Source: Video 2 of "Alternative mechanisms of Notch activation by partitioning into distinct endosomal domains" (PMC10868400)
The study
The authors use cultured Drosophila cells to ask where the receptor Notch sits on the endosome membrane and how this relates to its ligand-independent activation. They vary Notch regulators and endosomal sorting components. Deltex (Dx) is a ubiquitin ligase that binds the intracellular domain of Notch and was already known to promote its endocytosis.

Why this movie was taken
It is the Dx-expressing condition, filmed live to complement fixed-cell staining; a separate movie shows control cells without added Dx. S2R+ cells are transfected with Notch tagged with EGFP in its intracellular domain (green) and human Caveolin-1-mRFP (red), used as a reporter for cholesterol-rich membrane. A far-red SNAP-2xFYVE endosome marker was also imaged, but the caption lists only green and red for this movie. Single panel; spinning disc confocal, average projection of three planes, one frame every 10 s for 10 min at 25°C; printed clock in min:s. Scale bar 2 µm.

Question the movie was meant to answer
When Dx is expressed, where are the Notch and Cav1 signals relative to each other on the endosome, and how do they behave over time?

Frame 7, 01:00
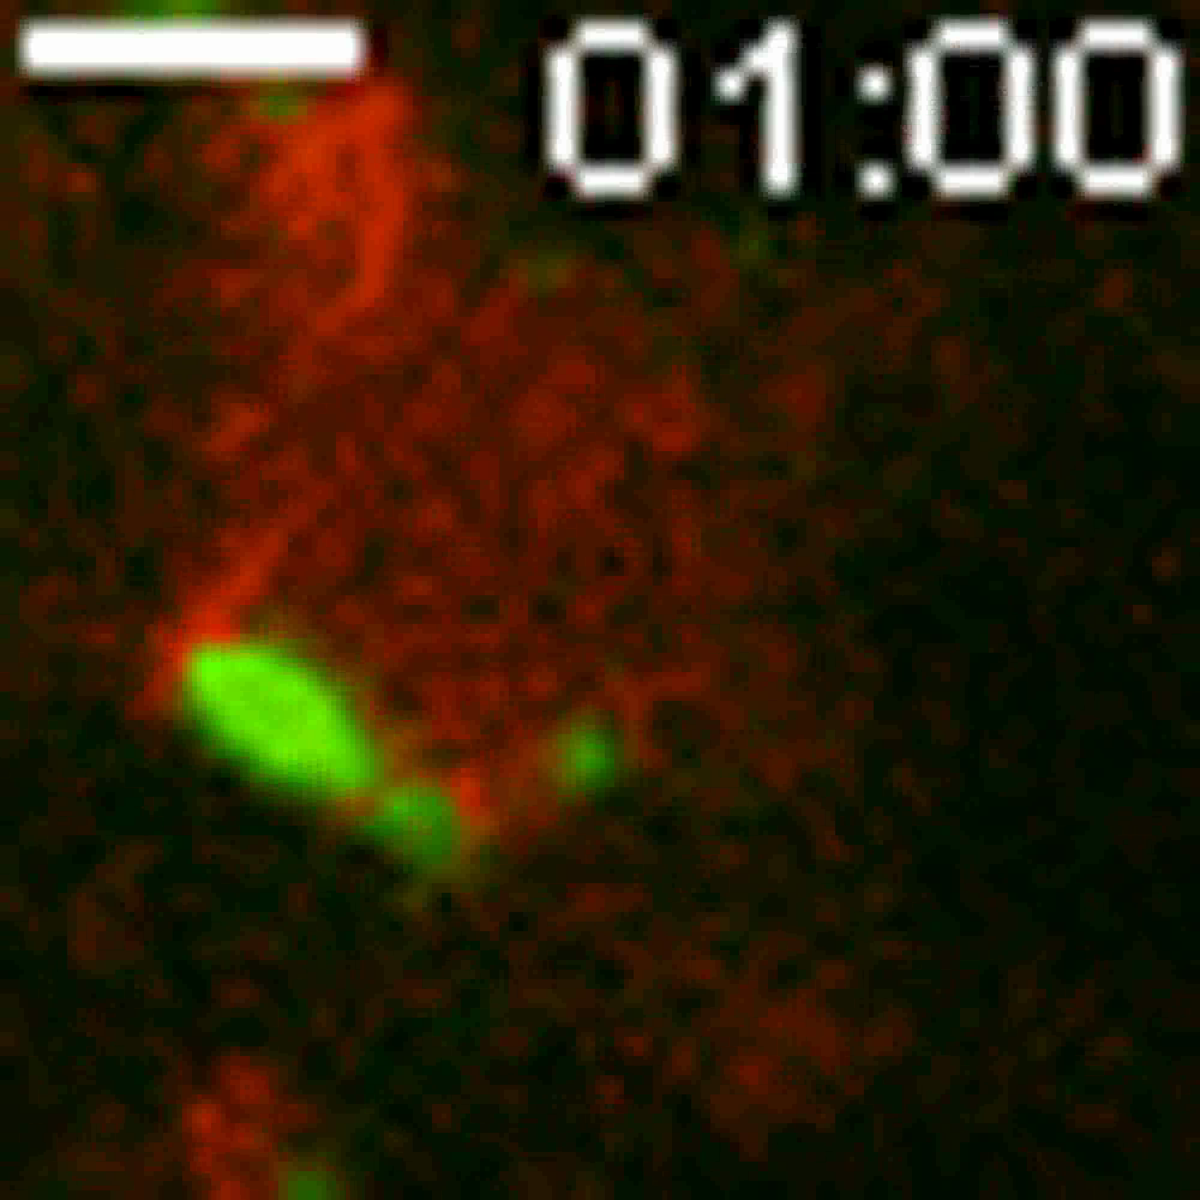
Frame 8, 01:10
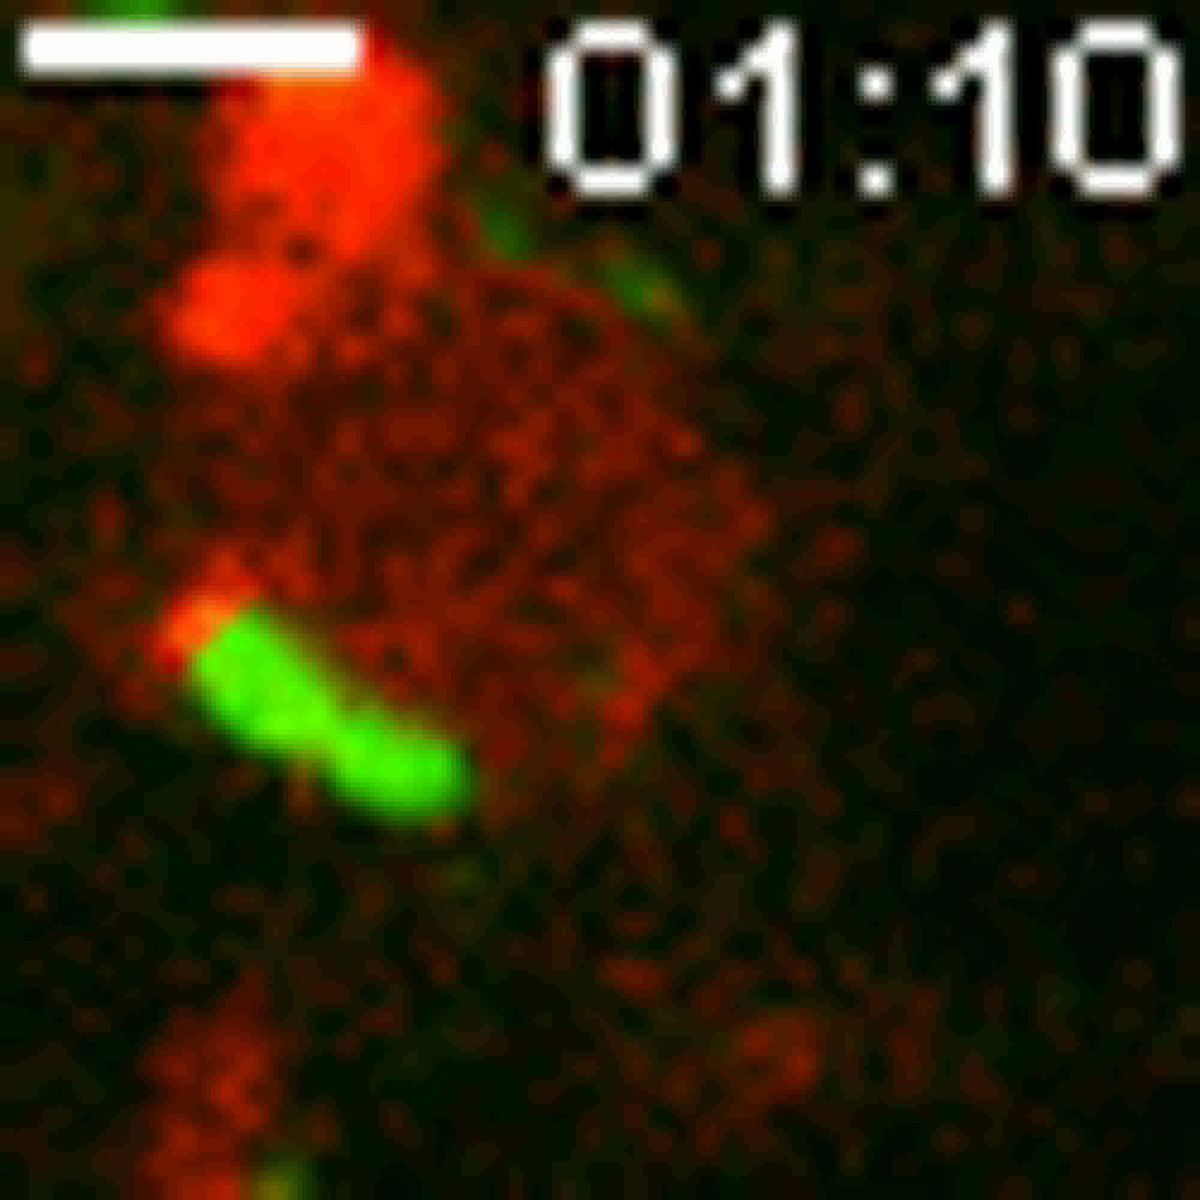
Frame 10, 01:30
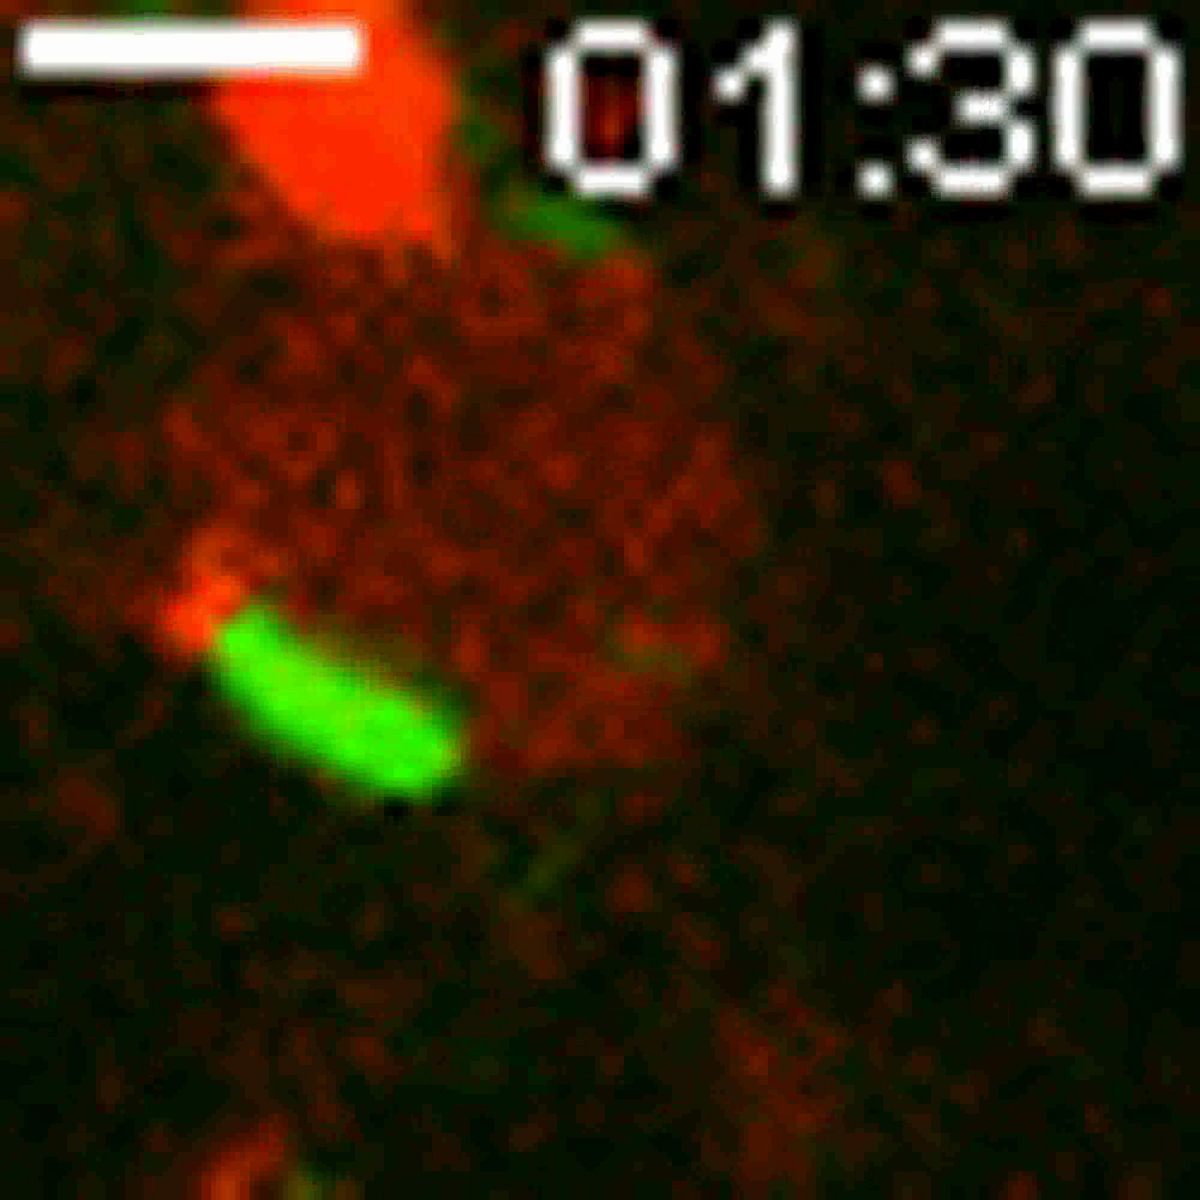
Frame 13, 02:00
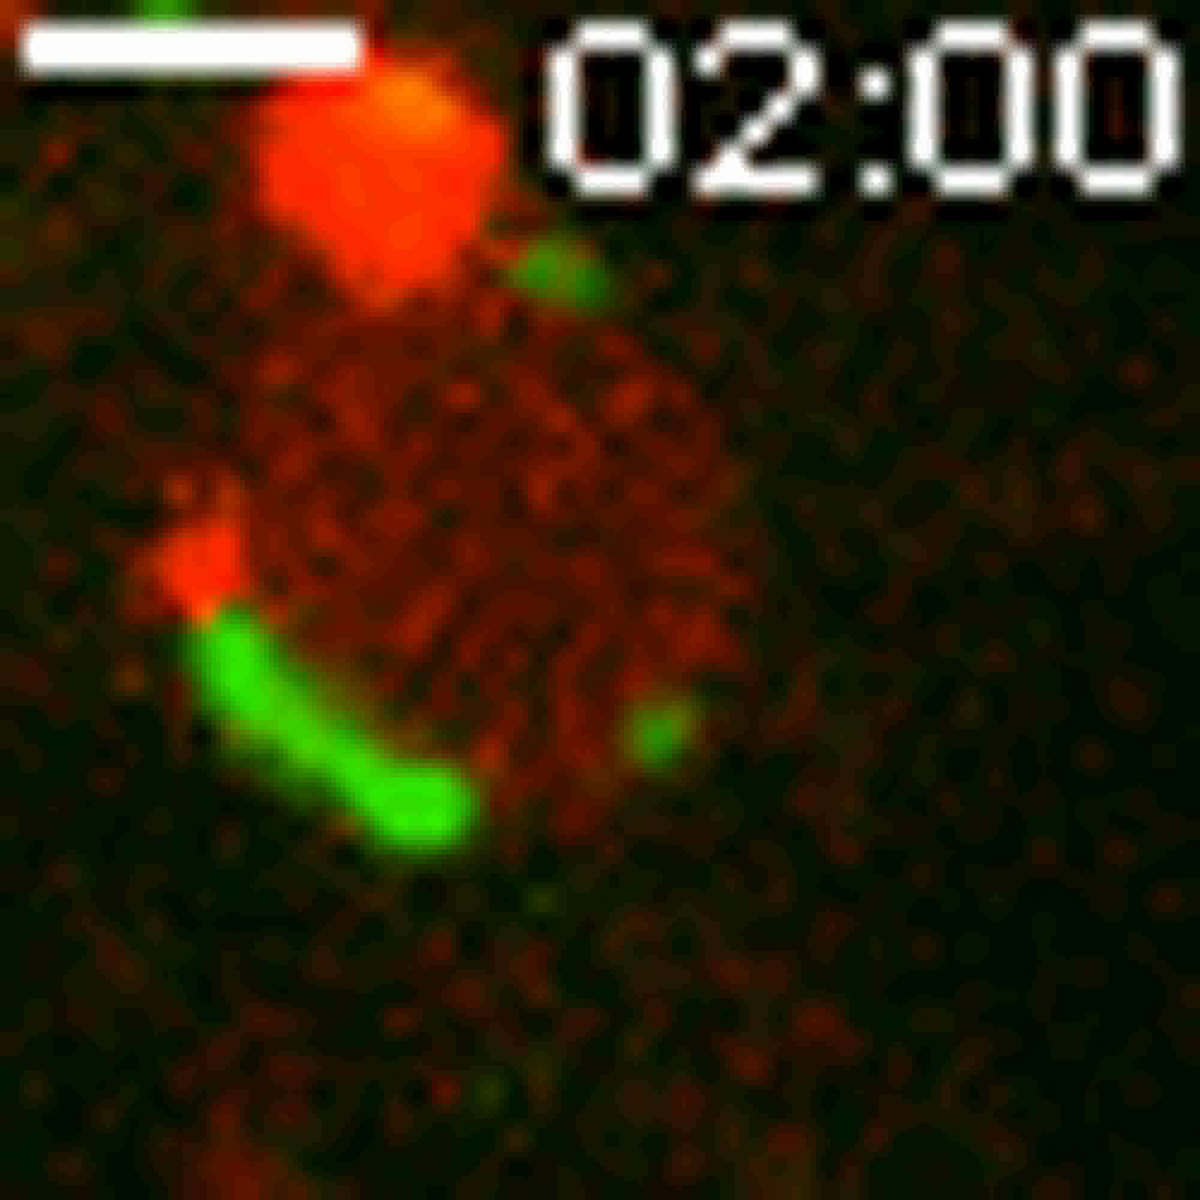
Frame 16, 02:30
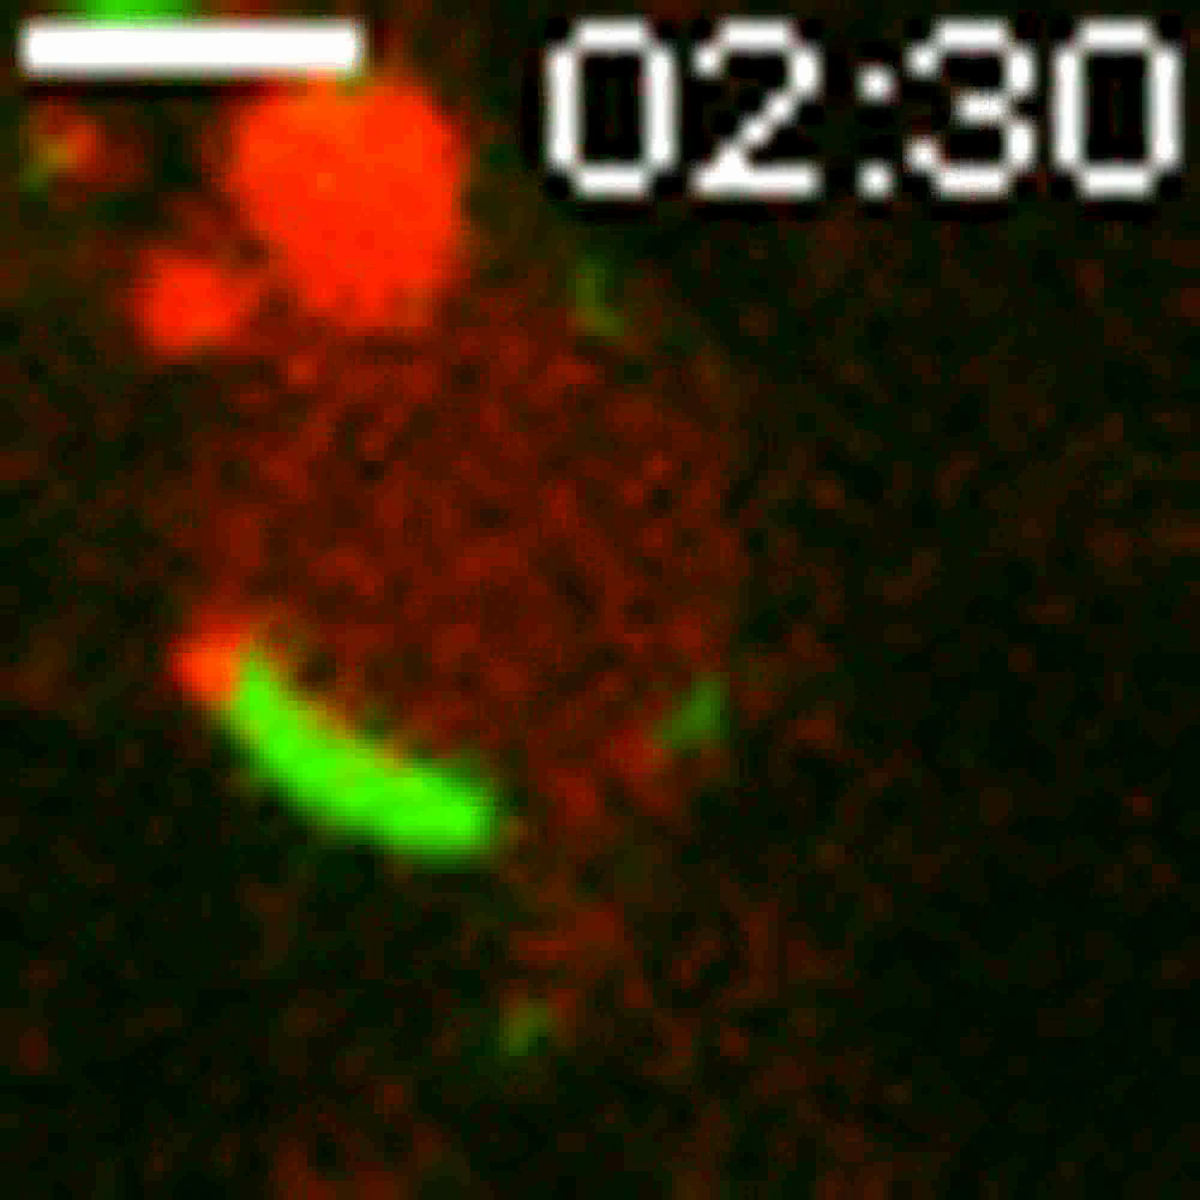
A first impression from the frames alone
Notch domain pinches, refills and rounds up like a cohesive fluid patch. Seen: paired lobes at 01:10, 03:40 and 06:20 return to one body within about 10 to 30 s. The patch also alternates between long band, half-moon and oval without spreading round the rim. Established: line tension rounds up fluid membrane domains, and crosslinked assemblies can be fluid inside yet bounded. Inference: Dx-associated Notch may form a cohesive phase or clustered assembly, more than a set of receptors passively excluded from cholesterol-rich membrane. Some contractions lose signal (04:00), so tilt or defocus contributes to part of this.

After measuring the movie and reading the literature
Notch patch shape changes do not prove fluidity
On one filmed endosome, a bright Notch patch lengthens, shortens and at times looks two-lobed while staying confined, but the flat movie cannot tell a fluid patch from a firm or uneven one turning in and out of view.

What cannot be tested comes first. Showing that this Notch patch is a cohesive fluid needs bleaching of half the patch, or its total signal in three dimensions. The movie offers neither, it shows one endosome, and the paper has no second Deltex movie.

In cells given extra Deltex, Notch gathers in a bright patch on the rim of a large endosome. In all 61 frames it covers a limited arc, mean 54 deg, while drifting about 100 deg round the rim. Its apparent length runs from 0.91 to 2.15 um. This much is seen.

The three reported pinches need narrowing. Two are brief, near 01:00-01:10 and at 03:40. The third, 06:20, lies within 13 consecutive two-peaked frames. Overall 22 of 61 frames have a dip below 0.9, so the patch is often uneven. Both brief events end with a change of signal, up at 01:10 and down by about a third after 03:40, so neither is a clean rejoining of constant material.

Rounding up is not shown. Length changes without clear widening, and aspect ratio stays near 2.1 in the last 20 frames. Since the patch is seen mostly edge-on, this does not exclude a round outline either.

Turning through the imaged slice is my preferred cause, at about 55%. The movie averages three of seven planes, about 1 um of a 3.4 um body, and signal changes together with length (r 0.60). Much counts against certainty. Simulated fluid and rigid patches can both give a positive length-signal link, and rigid runs scatter widely. A single rigid patch never looked two-lobed; a rigid pair did so too often. The real patch is thicker than the simulated edge-on ones. Changes elsewhere in the image do not follow the dips. A fluid domain (18%), tethered vesicles (17%) and real arrival or loss of Notch (10%) remain open.

Control patches also lengthen, shorten and move by eye, so no Deltex effect on shape is claimed.

Fig 1F shows this endosome changing from oval to band to compact, without discussion of shape. Fixed images in Fig 2 place Notch with Deltex, clathrin and ESCRT-0. The nearest outside work I opened shows WASH domains coalescing on endosomes after actin loss, while HRS domains did not.

What is left as new is small: measured, apparent shape fluctuation of one confined patch. Its cause is unresolved; the authors' full stacks would be the cheapest test.

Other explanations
(a) Cohesive fluid Dx/ESCRT-0 domain that truly reshapes: about 18%. For: one confined body in 61 of 61 frames; two brief two-lobed events close in 10-20 s; fixed cells place Notch with Dx, Stam, Hrs and clathrin. Against: no rounding in frames 42-61 (though edge-on views cannot exclude it); signal changes at both brief events; HRS domains elsewhere did not coalesce. A simulated conserved fluid patch gave slope 0.27+/-0.01 and intensity CV 0.03; it was kept at the equator, so a fluid patch extending in z is not excluded.
(b) Tethered vesicles or adjacent subdomains swinging through focus: about 17%. For: thickness 0.70 um against about 0.25-0.45 um for small spots; late patch centre outside the red lumen; separate-looking lobes at 03:40. In Fig 1F the FYVE panel is bright at the patch at the first time point, but it is a merge with Notch, so this is uncertain. Against: the long axis is within 10 deg of the rim tangent in about 49 of 61 frames.
(c) Real arrival or loss of Notch by fusion, fission or exchange ('refill'): about 10%. For: signal rises 48 to 59 when the second lobe brightens at 01:10. Against: I saw no vesicle merge; the satellite seems to return at 02:00.
Saturation and compression alter lobe contrast but do not make the 03:40 gap, where no pixel reaches 250.

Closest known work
NEAREST: PMC3380866 (opened by passages): WASH domains on enlarged endosomes coalesce live after actin depolymerisation. Same: discrete domains on large endosomes, spinning disc. Differs: mammalian cells, drug, WASH/retromer, no Notch. HRS domains there did not coalesce (fixed cells), which counts against assuming fluid behaviour in an ESCRT-0-type patch.
PMC10868400 (source, opened by passages): same movie; confinement and Dx/clathrin/ESCRT-0 colocalisation reported, shape over time not reported in passages read.
PMC6062606 (opened by passages): HRS and clathrin recruitment waves, HRS dwell 195+/-67 s; intensity, not shape.
Search openings only: PMC5821850 (Numb-Pon phase separation), PMC11924212 (polyubiquitin cargo clusters on model membranes), PMC10776997 (yeast vacuole phase separation).
LEFT AS NEW: only the measured apparent length and lobe fluctuations of one Dx-condition Notch patch. Fluidity or cohesion is not established.

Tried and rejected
Length-signal slope as a fluid/rigid test: both model types give positive slopes and rigid runs scatter from -0.48 to 0.90, so it does not discriminate. Global refocus as cause of all pinches: background change does not follow dips. Satellite merging as the second lobe at 01:10: by eye it is at a different rim angle and returns. V5 rim plot: clock and centre jump. V1 rim widths: background, not compared numerically. Two searches for Deltex/Notch patches or condensates found no matching endosomal case in the openings.

